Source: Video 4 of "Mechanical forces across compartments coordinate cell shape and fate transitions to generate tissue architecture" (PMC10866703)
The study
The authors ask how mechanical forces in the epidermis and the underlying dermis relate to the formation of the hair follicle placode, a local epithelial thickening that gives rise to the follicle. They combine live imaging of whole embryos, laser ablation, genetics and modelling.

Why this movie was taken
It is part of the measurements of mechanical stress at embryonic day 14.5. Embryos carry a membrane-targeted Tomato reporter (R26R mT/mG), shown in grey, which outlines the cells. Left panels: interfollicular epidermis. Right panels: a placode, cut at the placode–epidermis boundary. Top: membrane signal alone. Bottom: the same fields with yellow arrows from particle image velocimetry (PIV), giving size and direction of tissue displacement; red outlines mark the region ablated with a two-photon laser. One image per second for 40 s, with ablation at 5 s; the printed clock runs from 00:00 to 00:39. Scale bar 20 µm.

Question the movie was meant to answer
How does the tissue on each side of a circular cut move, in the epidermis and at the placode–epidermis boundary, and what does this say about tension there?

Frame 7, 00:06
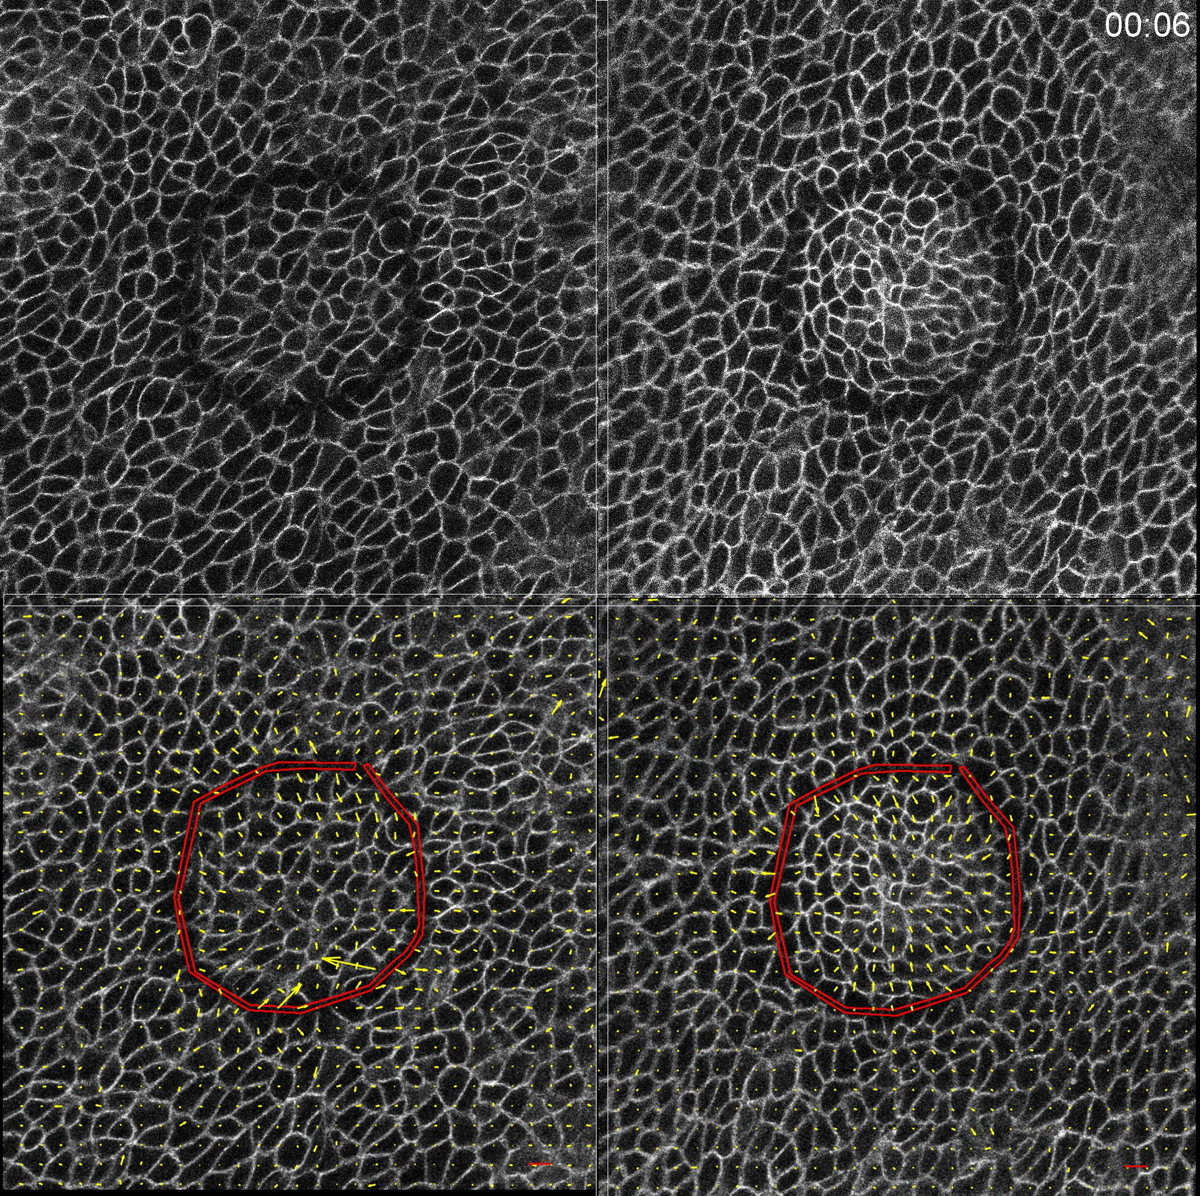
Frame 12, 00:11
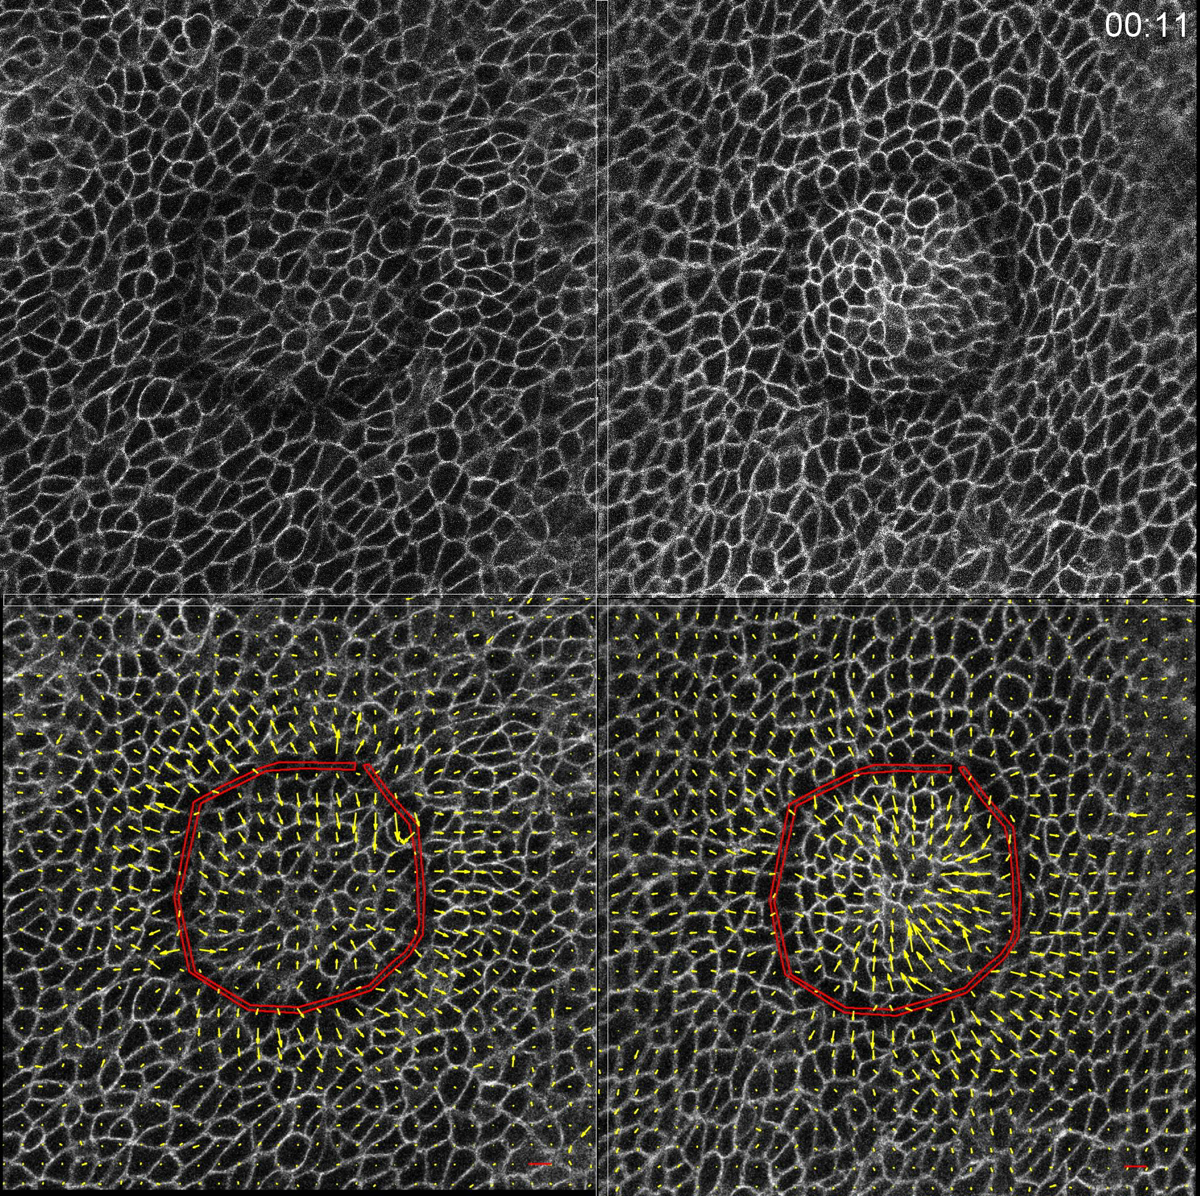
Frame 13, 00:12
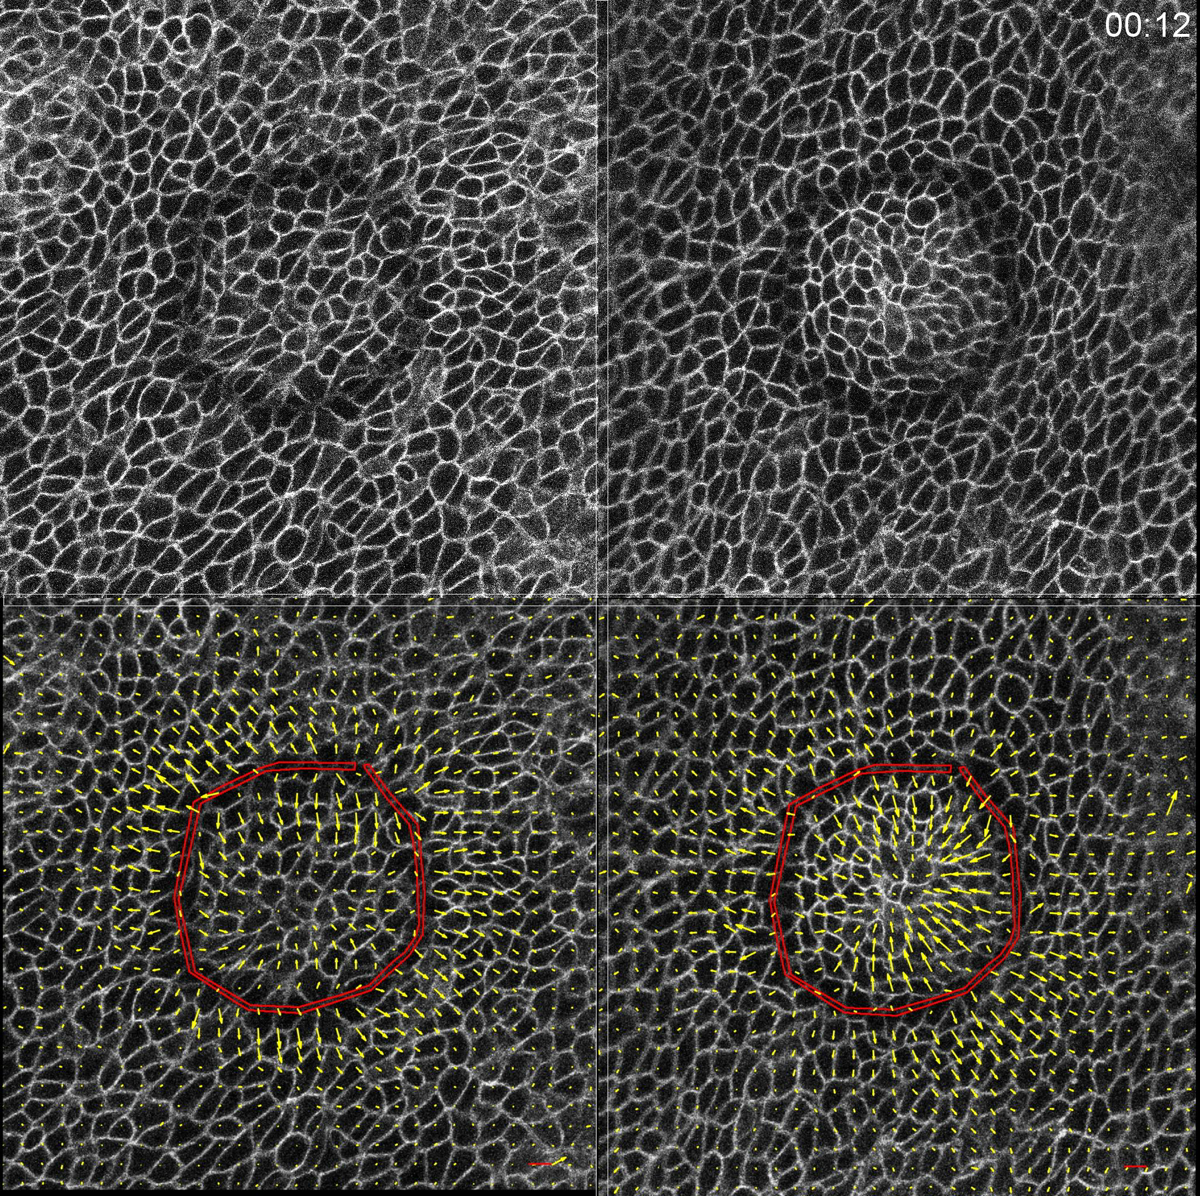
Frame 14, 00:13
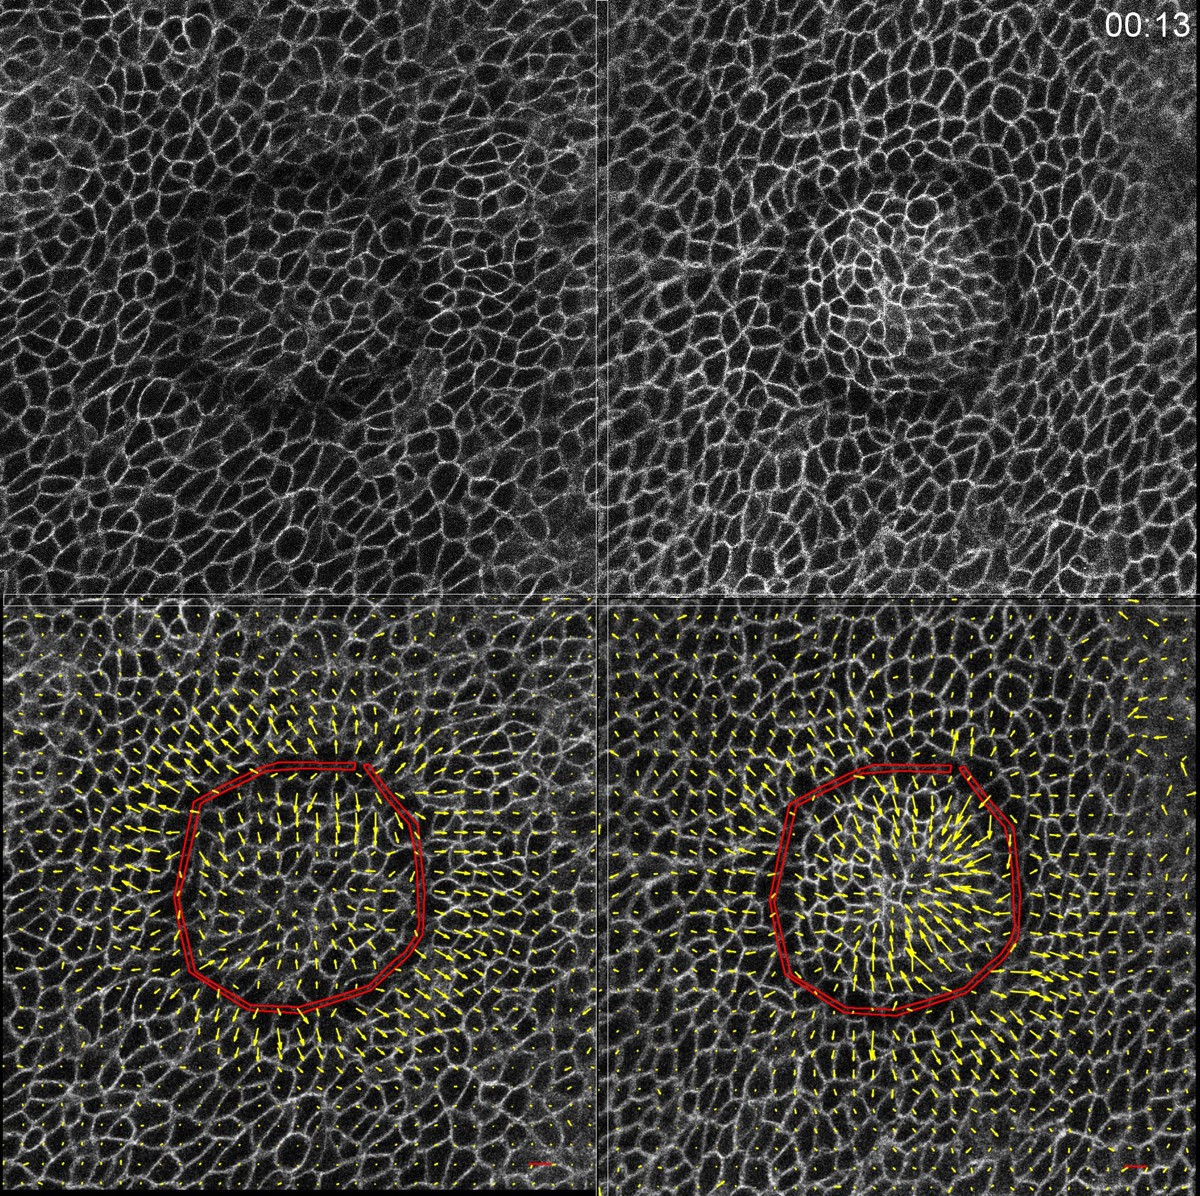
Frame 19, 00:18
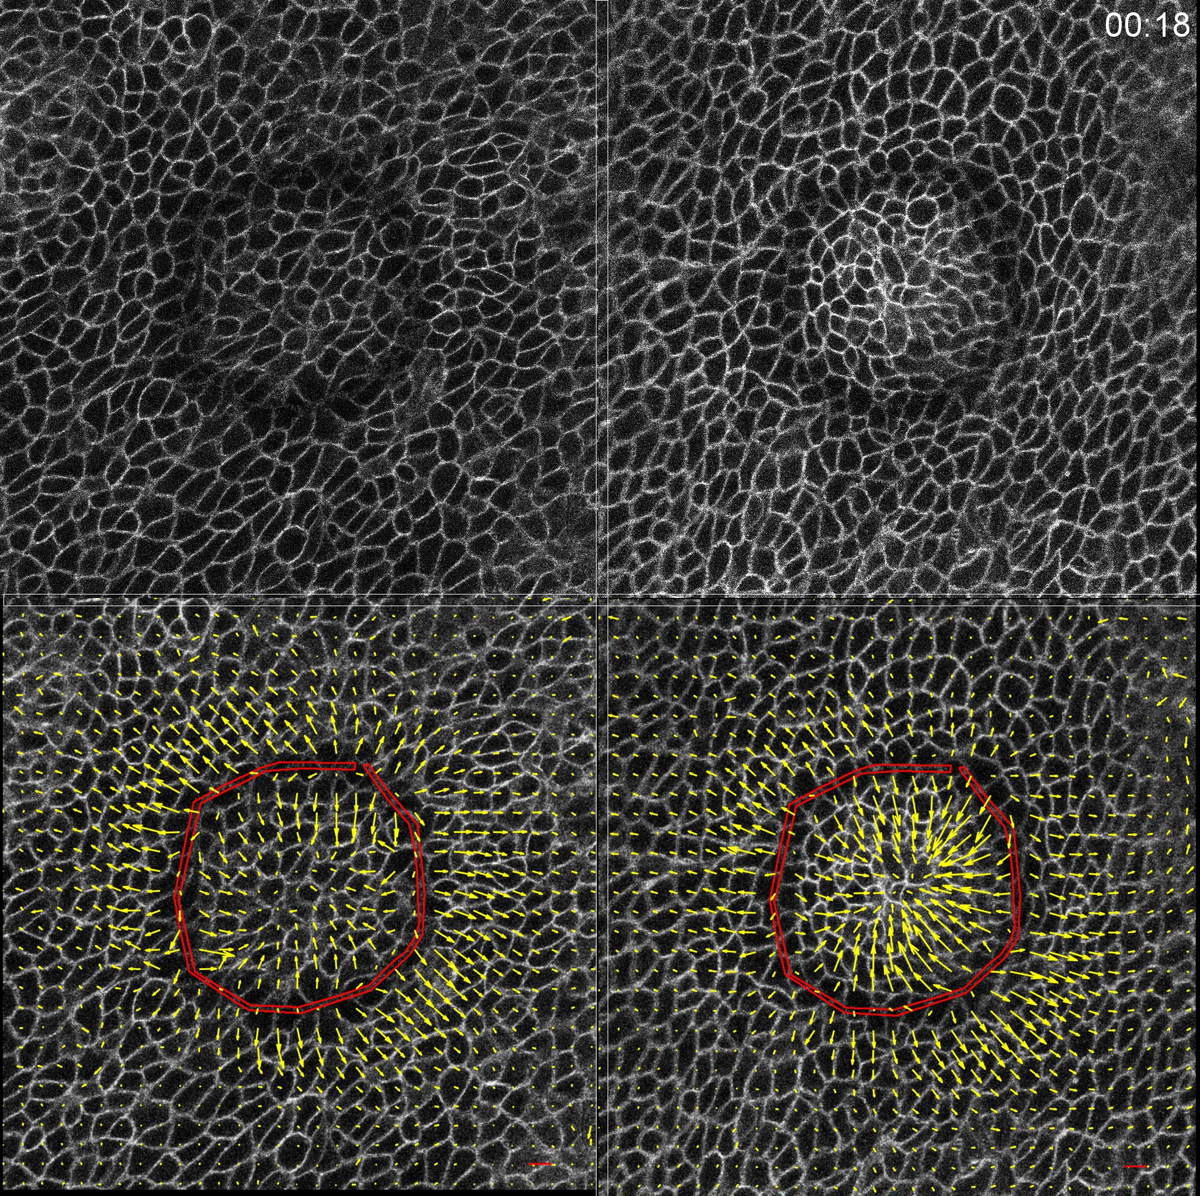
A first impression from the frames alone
Placode convergence could be partly an axial shift of tilted cells seen in one optical plane, not only in-plane shrinkage. Seen: inward displacement in the placode grows with distance from a point near the centre and reaches deep into the group, whereas the epidermal patch moves mainly near its rim. Cells on the fast flank already had long outlines pointing toward that point, as tall, tilted cells cut obliquely would have. After the cut some outlines near the centre look crisper than just before it. Inference: if the freed placode rises or sinks slightly, outlines of cells tilted toward the axis would shift sideways in a fixed plane, more so where tilt is greater. That one process could give the near-even convergence, the uneven flanks and the lack of visible cell narrowing. It would also mean that release lets the placode bend or move along its depth, which matters for invagination. In-plane elastic shrinkage of a softer or less anchored placode remains an equally serious reading.

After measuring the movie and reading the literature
Cut placode shrinks inward; depth shift unproven
In the one early hair follicle bud filmed, cells freed by a ring-shaped laser cut drew inward by about 9% in area, against about 5% in the one patch of ordinary skin, and this single-plane movie cannot show whether movement in depth contributes.

No z-data exist around this cut, so whether depth motion contributes cannot be tested here. What follows rests on one placode and one epidermal patch.

A ring cut around an E14.5 hair placode releases tissue on both sides. The first reader saw the freed placode converge throughout while an epidermal patch moved mainly at its rim, and proposed that leaning cells sliding through the focal plane might explain part of this.

The convergence is real in this pair. Re-measured on raw panels after drift removal, the placode loses 8.8% of its area and the patch 4.6%; in the inner half, 8.9% against 1.7%, although outer recoil is almost equal. Divergence is near zero before the cut and starts with it.

The supporting clues are weaker. Placode-centre outlines sharpen less than uncut tissue in that panel. Cells do narrow: about 48 of 68 placode cells shrink, with a summed area ratio of 0.913 where the flow predicts 0.916. Fewer placode than epidermal cells shrink (0.71 v 0.79) and the median intervals overlap, so cell areas alone do not show the tissue difference. Radial elongation leans the expected way but does not beat a rotation null (p=0.11); blur does so once in six tests (p=0.03).

Cell areas cannot decide the matter either: outlines tile the plane, so they shrink whether material moves sideways or a fan of cells moves through focus. The two interiors follow the same time course, half-time 8-9 s, so one relaxation reaching further in the placode is sufficient. The paper's E14.5 placode cells are nearly columnar; mimicking 8.8% by depth shift would take about a cell height at their median shape, or 1 µm at the upper extreme. That is inference from other embryos.

I favour in-plane relaxation with weaker internal resistance, at about 70%. Against it stand Movie 5, where a small disc cut inside a placode did not converge, and the paper's low tension inside the placode. A contractile suprabasal canopy is a fair rival. A small depth component is likely as a by-product, but unmeasured.

The paper already plots the placode's inward profile over seven mice (Extended Data Fig. 2e), with an inner peak about a third of mine, so this movie may be a strong example. Fast elastic bending of a released placode is known from tooth explants (PMC4784948). What is left is a caution: single-plane recoil in thickened tissue needs z-stacks before small strains are read as purely in-plane.

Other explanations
Main-cause probabilities sum with the 70% above.

1. Axial shift of leaning cells as MAIN cause: about 10%. For: leaning shoulder cells in related placodes; elongation rho 0.37 (p=0.11) and blur rho -0.39 (p=0.03 uncorrected); lower warp match in the placode core (0.923 v 0.971), though the epidermal core also falls below its surround (0.962 v 0.992). Against: no sharpness rise beyond the surround, same kinetics as epidermis, large shift needed at the median cell shape (inference). Test needed: z-stacks; cannot be run.

2. Suprabasal canopy pulling the freed placode inward as main cause: about 15%. For: high suprabasal and low basal placode pMLC2; suprabasal recoil in tooth placodes. The movie cannot separate it from basal elasticity. Test needed: layer-specific cuts; cannot be run.

3. Focus or embryo drift: about 3%. Far-field divergence rises with a similar time course after the cut, but is thirty-fold smaller and opposite in sign; sideways drift starts before the cut and convergence does not.

4. PIV, bleaching or display artefact: about 2%. A second method on the raw panel reproduces it, with null pre-cut values.

Not exclusive: axial shift as a minor side effect, about 55%. Constant volume would turn a 9% area loss into about 9% thickening, under 1 µm per 8.5 µm cell (inference, not measured).

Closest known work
PMC10866703 (source, opened in passages): same experiment; plots the placode inner profile; does not, in the passages read, consider depth motion or compare inner reach between tissues.

PMC4784948 (Panousopoulou & Green 2016, opened in passages): nearest other paper. Tooth placode explants cut at the flank bend by 40 degrees in as little as 150 s, suprabasal cuts recoil, and leaning shoulder cells are described, with nuclear patterns extending this to hair follicles. Same: release from the flank lets a placode change shape fast and elastically. Different: excised explants seen in the frontal plane, not a ring cut in whole-embryo E14.5 skin seen en face.

PMC7217937: abstract only; vertical cell movement in salivary gland and tooth invagination.

Left as new: only the measured contrast in inner reach (1 placode v 1 patch) and the untested caution about single-plane recoil. Searches on ablation mechanics and out-of-plane artefacts had poor coverage, so absence is weak evidence.

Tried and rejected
- A check inner masks failed to close; affine fits rejected, replaced in a check.
- A check naive patch correlation (Spearman -0.40, p=0.0017, signed velocity; 12-sector version -0.54, p=0.07) ignored spatial correlation; rotation/mirror null gives p=0.11.
- Blur v local convergence (rho -0.39, p=0.03): noted as leaning toward tilt, not credited after six placode tests.
- Cell-area fall as the deciding test: rejected on geometry, both readings predict it.
- Sharpness as a depth indicator: no rise beyond the surround; no known depth shift was available to calibrate it, so its null is weak.
- Movie 8 inset 8 µm deeper and Movie 3 side view: E15.5, more bulb-like, not transferable. Movie 6: dermal cut at E15.5.
- Movie 5 as a replicate: small partly bleached discs; its placode disc went against convergence.

